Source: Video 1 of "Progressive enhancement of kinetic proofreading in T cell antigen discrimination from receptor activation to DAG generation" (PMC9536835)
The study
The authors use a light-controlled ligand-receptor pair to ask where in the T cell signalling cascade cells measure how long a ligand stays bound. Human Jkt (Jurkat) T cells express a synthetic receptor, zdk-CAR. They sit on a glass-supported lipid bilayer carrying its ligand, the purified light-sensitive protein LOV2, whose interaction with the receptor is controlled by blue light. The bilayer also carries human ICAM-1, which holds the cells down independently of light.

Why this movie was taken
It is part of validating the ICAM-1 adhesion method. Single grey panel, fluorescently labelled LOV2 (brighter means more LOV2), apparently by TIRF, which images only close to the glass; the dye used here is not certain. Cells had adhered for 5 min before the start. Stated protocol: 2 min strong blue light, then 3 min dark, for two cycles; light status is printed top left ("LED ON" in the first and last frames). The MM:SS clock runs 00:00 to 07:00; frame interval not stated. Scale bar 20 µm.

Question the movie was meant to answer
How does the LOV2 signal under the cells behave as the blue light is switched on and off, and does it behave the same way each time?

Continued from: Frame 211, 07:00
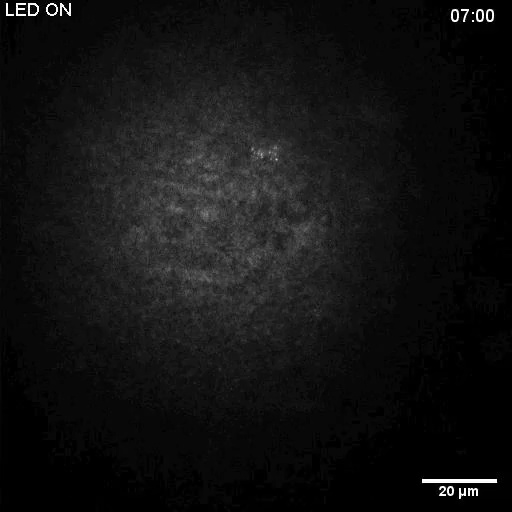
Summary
Zdk-CAR receptors trap LOV2, which otherwise diffuses in the bilayer, beneath each Jurkat cell. From other work, Zdk binds dark-state LOV2 and blue light quickly breaks that bond (PMC6488292). At 00:00, with the light only just marked on, about twenty contacts hold granular LOV2, probably receptor-bound microclusters. Grains lose most of their contrast by 00:06, but some 60% of the excess ligand is still under the cells; it then decays with a time constant of about 12 s, to just under a tenth by 00:33 and almost none by 00:45, while the haze of mobile LOV2 brightens slightly. The light goes off between 02:00 and 02:03. Receptors visibly recapture ligand from about 02:15, regain about half their first excess by 03:30, and level off only after about 04:30. This is slower than LOV2's known recovery (37 to 81 s; PMC10751770), so receptor capture or ligand supply probably also limits it. Light returns between 04:57 and 05:00, release repeats, and the second lit state lasts to 07:00. Contacts return at the same sites, so the cells probably stayed attached, presumably through ICAM-1.

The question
LOV2 enrichment under the cells is lost over tens of seconds in blue light, most of it within 12 s, and returns over more than two minutes in darkness. Release is nearly identical both times: about 62% of the excess remains after 6 s and about 12% after 27 s, with a similar lit state. Rebinding is seen once, from 02:15 to 04:57, reaching roughly 70 to 90% of the first level, depending on how contacts are outlined. The movie therefore answers clearly that binding is reversible and release repeats, but only partly whether the whole cycle repeats, because it ends before a second dark period. Continued adhesion is inferred, since the cells themselves are not imaged; in the study's Zap70 movie, cells do stay in place through both light periods. Dark spots and pale arcs in the central haze are fixed illumination structure, not biology.

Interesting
1. LOV2 leaves contacts in about 12 s, although strong light can cut the LOV2-Zdk half-life to about 0.5 s in other work, and grains vanish before bulk ligand. Freed ligand may rebind or diffuse slowly under the cell. The timing is fairly certain, the cause is not. Varying light intensity and receptor number, with an inert bilayer protein as diffusion control, would test it.

2. Sharp puncta within one cell-sized contact resist light and strengthen in it, by about 1.7-fold from 00:45 to 01:57 and about twofold from 05:15 to 06:45. The cell may be clustering or internalising LOV2, or moving it nearer the glass. The gain is fairly certain, but it is one cell. An acid wash or extracellular quencher, with endocytosis blocked, would separate surface from internal ligand.

3. Recovery is slow and uneven: by 04:51 the elongated and compact contacts regain only about 75 to 80% of their first excess, while some weaker contacts exceed theirs. Receptors may be internalised or redistributed, or cells may have spread differently. I am moderately sure of the unevenness, since the start is a single frame. Tagged receptor, an image of the footprint and a longer dark period would help.

